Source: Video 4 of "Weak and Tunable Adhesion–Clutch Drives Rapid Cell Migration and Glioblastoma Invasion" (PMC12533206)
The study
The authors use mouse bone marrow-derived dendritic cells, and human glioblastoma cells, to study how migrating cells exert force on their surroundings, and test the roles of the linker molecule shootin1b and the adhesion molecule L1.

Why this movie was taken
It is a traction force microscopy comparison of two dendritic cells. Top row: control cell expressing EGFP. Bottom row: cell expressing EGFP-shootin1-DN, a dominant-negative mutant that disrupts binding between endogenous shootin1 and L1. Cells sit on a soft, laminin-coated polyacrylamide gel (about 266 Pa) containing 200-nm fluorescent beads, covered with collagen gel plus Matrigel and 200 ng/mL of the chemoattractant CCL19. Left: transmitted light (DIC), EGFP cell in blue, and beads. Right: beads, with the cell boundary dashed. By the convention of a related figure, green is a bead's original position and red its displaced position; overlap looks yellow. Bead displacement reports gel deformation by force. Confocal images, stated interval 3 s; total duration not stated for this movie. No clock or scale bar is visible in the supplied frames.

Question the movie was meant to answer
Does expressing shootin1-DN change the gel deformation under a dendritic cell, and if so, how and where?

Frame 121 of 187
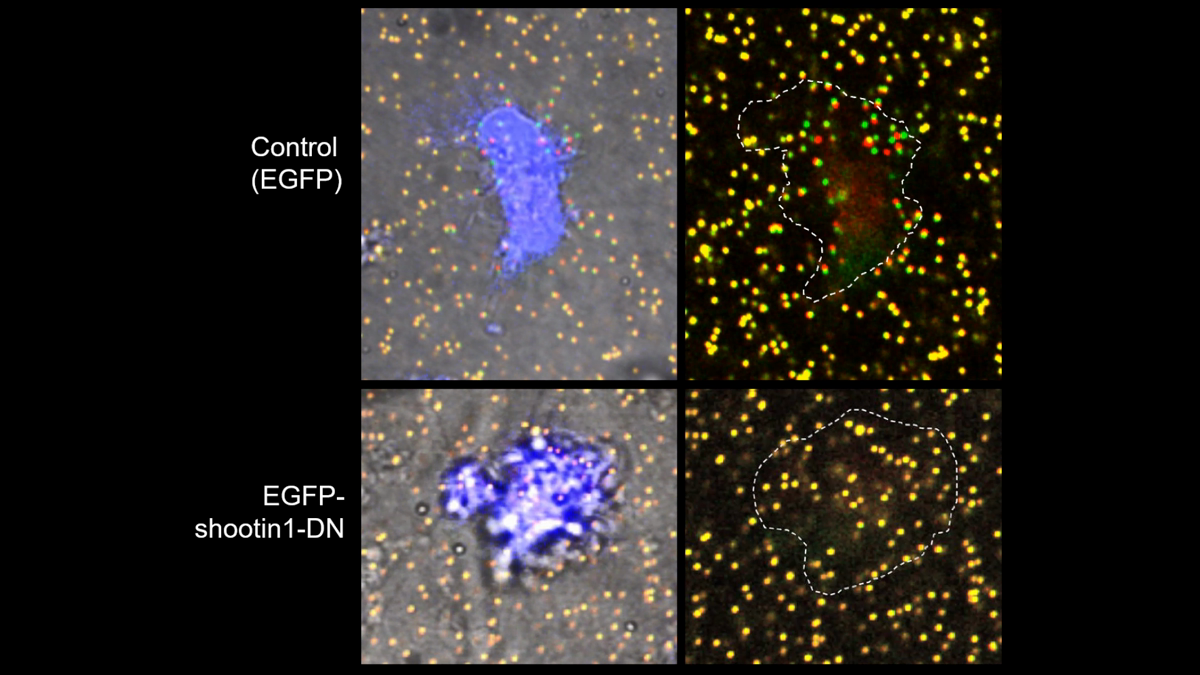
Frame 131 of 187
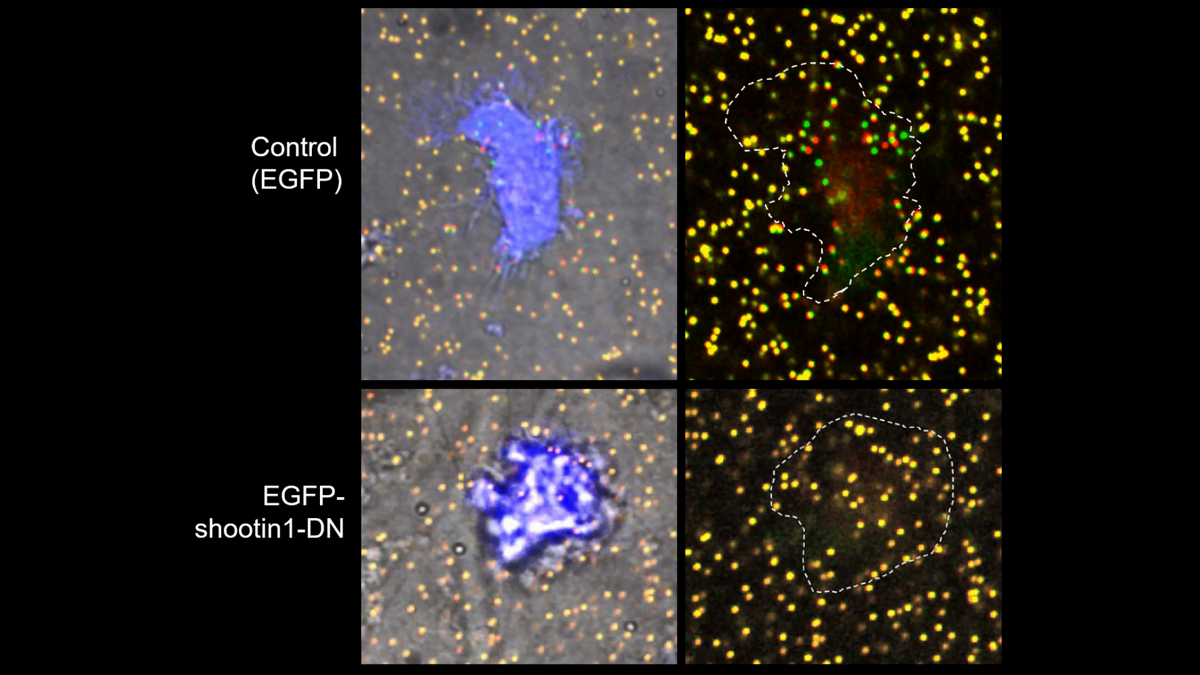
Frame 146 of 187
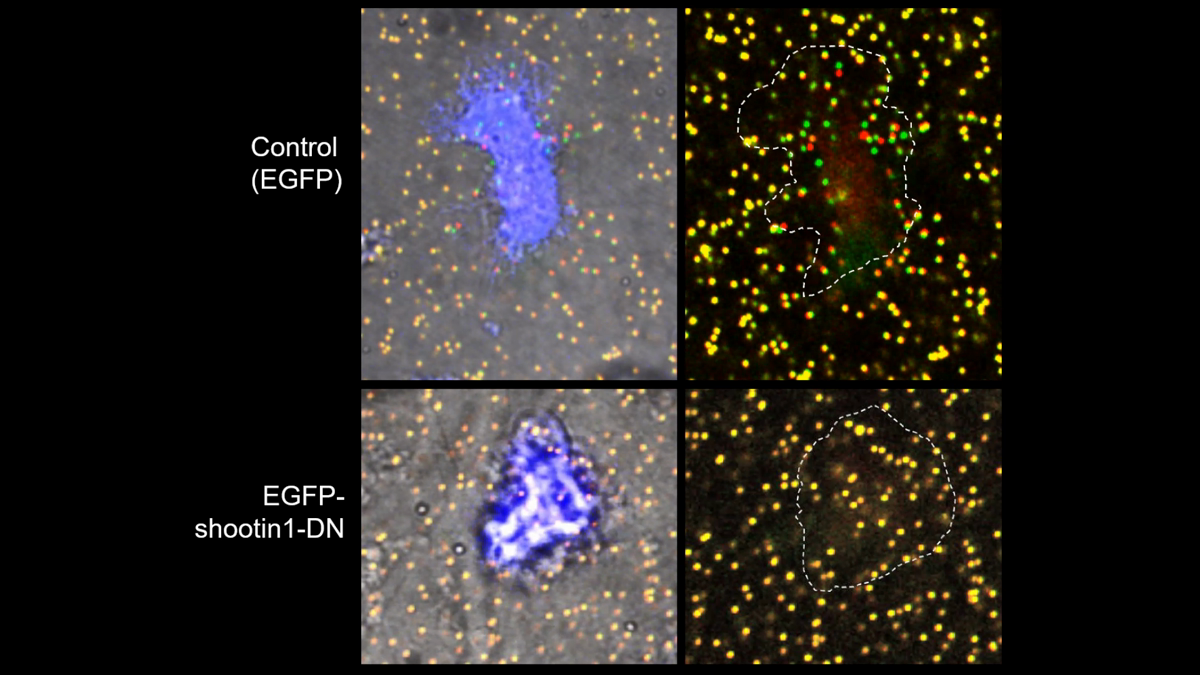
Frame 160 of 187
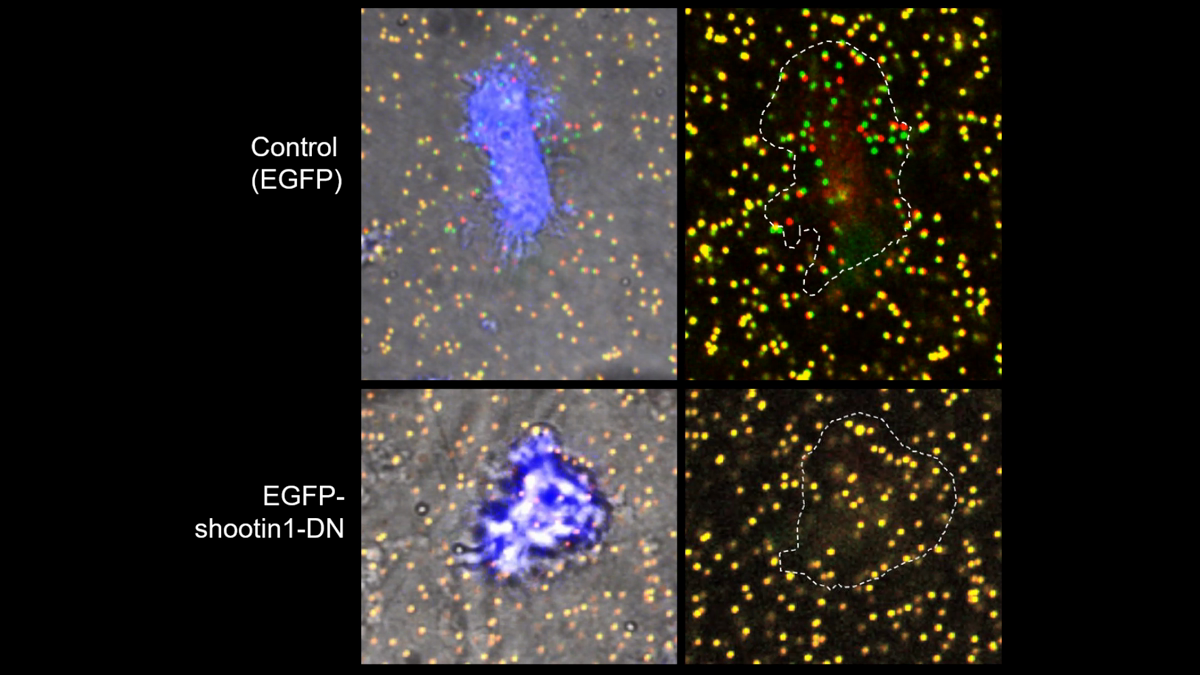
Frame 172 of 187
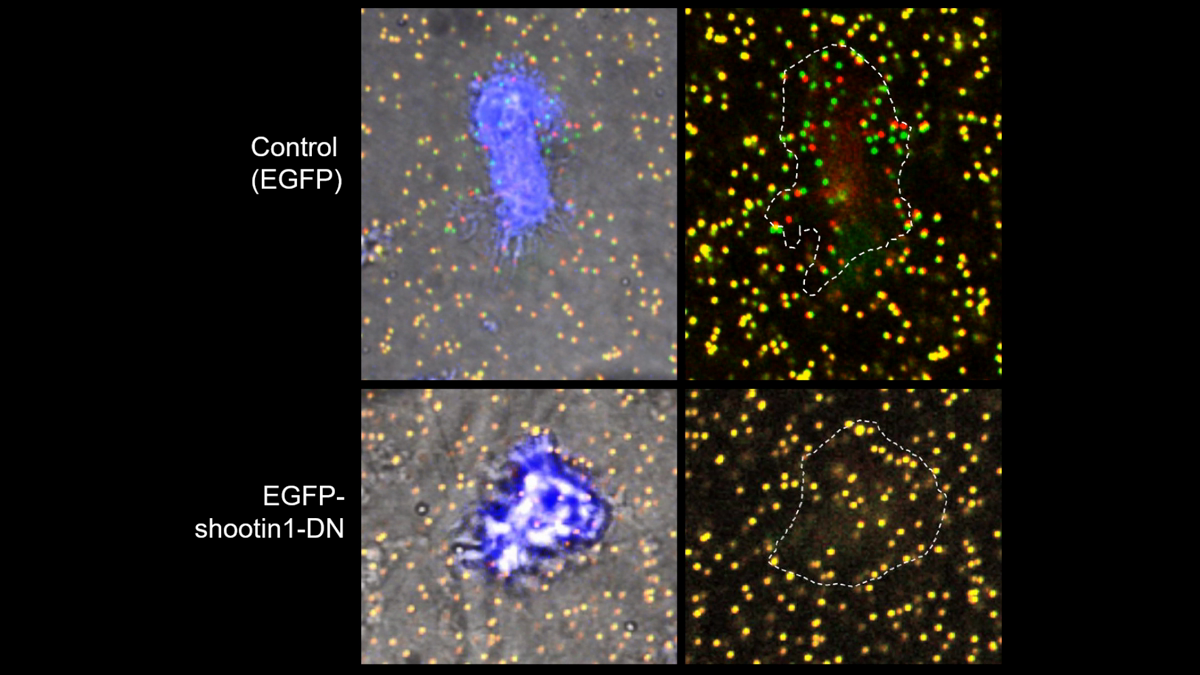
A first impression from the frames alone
New gel grip follows protrusion within a few acquisitions. Seen: the forward fringe passes over gel whose beads still overlap, and beads at that margin then separate rearward, increasingly so by 160. Inference: the delay between covering the gel and pulling it is a direct readout of clutch engagement time, a more specific test of shootin1b-L1 coupling than total displacement. Integrin adhesion or contraction could also set the delay.

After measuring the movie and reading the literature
Some gel beads pulled on contact, others later
As the front of one migrating dendritic cell spreads over soft gel, the most strongly pulled bead starts moving when the front touches it, while most other beads that move there do so only after about half a minute or more, so this movie does not give one single "grip delay".

The first reader saw the front of the control dendritic cell pass over undisturbed gel and beads there then move rearward, and proposed the delay as a readout of clutch engagement. Two things speak against a simple version: the most obvious bead shows no delay, and lags differ widely between beads and cells.

That bead is still in the bead panel until the drawn outline touches it at frame 130. In the DIC panel, faint EGFP reaches it at frame 126 and it shifts at 126-128. It first moves sideways and slightly forward, then goes rearward by about 15 pixels by frame 160. At frame 143 its six nearest tracked neighbours had moved no more than 0.7 pixel against its 5.5, so it is not being carried by them.

A delay does exist for other beads. After removing unreliable tracks, 10 of 17 control beads crossed by the edge moved: 3 at or before contact, 7 after 11-17 displayed updates, at least 33-51 seconds, but by only about 2-5 pixels. These seven waits are fairly alike across three episodes, which favours the reader. The WT cell of Video S3 had 23 of 55 movers with lags from prompt to 54 updates and a median of 5, so no common delay emerges. Elastic spread from strongly pulled spots may explain part of the small late motions. I had suspected that late motion follows arrival of thick cytoplasm; measured against EGFP, the spread did not shrink, so that idea is dropped.

The molecular claim is untested. In the DN cell 0 of 26 encounters moved, although an artificial 2-pixel shift was recovered in 43 of 48 beads. That suits lost engagement, but also lower force, and gives no delay to compare. In the KO cell 2 of 4 moved, after 7 and 8 updates. Each condition is one cell, outlines are hand-drawn, panels are slightly out of step and updates were dropped. No actin, integrin or myosin signal is present.

The source reports rearward front forces, their reduction in KO and DN, and one bead kymograph with an onset; Fig 2 shows slipping of the clutch molecules. I found no bead delay relative to edge arrival in the parts read. The image of Fig S3, which shows this experiment, could not be opened; its legend was read. A latency phase before strong coupling is already described for apCAM adhesions in growth cones. What remains is the per-bead timing and its spread: modest, and a case of a known kind.

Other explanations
1. A waiting time for clutch engagement, as proposed (about 20% as the sole cause). For: 7 of 10 clean control movers wait 11-17 updates. Against: 3 of 10 do not wait; WT median is 5 with range -2 to 54; a 1.5 px threshold on slow creep can itself lengthen the lag (at 2.5 px, control lags are 2-29, a check, before swap removal). DN gives no onset to time (0/26).
2. Elastic drag on late movers (cannot be excluded, about 35% as a contributor). For: by frame 160, when the main bead has moved 13.5 px, neighbours have moved 1-3 px. Against as a full account: beads 32-38 px away moved as much or more (2.8, 3.7 px) than nearer ones. Against for the main bead itself: it starts alone while its neighbours stay within 0.5 px at frame 130.
3. Direct handling of a surface-exposed bead (about 25% as a contributor). For: the main bead moves many times more than its neighbours. Bead depth is unknown.
4. Drift, focus, reference change or display artefact (about 3%): far beads stable, motion seen in both panels.
5. Integrin adhesion or myosin contraction: untested.

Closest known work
Nearest opened: the source, PMC12533206 (text, Figs 1 and 2): same cells, rearward force at the front, a bead kymograph with an onset. Left over here: per-bead timing against edge arrival, and its spread. PMC3765355 (passages read): apCAM adhesions on growth cones pass through a latency phase with intermittent weak coupling to actin flow before strong coupling; same idea of delay before force, different cell and trapped beads. PMC10875621 (passages read): shootin1a/DCC grip and slip, same bead method on ~270 Pa gel in growth cones; no edge-arrival delay in what I read. PMC2581916 (passages read): spreading fibroblasts protrude with low traction, then contract with high traction; phases of the whole cell, not beads. PMC3556026 (opened, delay terms not found). PMC2535565 (abstract only).

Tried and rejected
Thick-cytoplasm arrival as the trigger: failed. A single late pull acting on all beads: for 8 late-arriving events onset times spread (SD 10.0) no less than lags (SD 7.3), not supported. Forward push before pull as a general step: outward shift >0.8 px in 21% control, 10% WT, 8% DN, 2 of 4 KO; not general. First tracker missed the target bead, corrected in a check. Tracks (61,129) and (84,187), with 9 px jumps, were dropped as unreliable. Blind-measurement check in DN: an artificial 2 px shift was recovered in 43 of 48 beads, so 0/26 is not tracker blindness; it was injected in one image, so slow drifts below 1.5 px remain possible: DN quartile maxima are 0.5-0.9, largest 1.4 px.

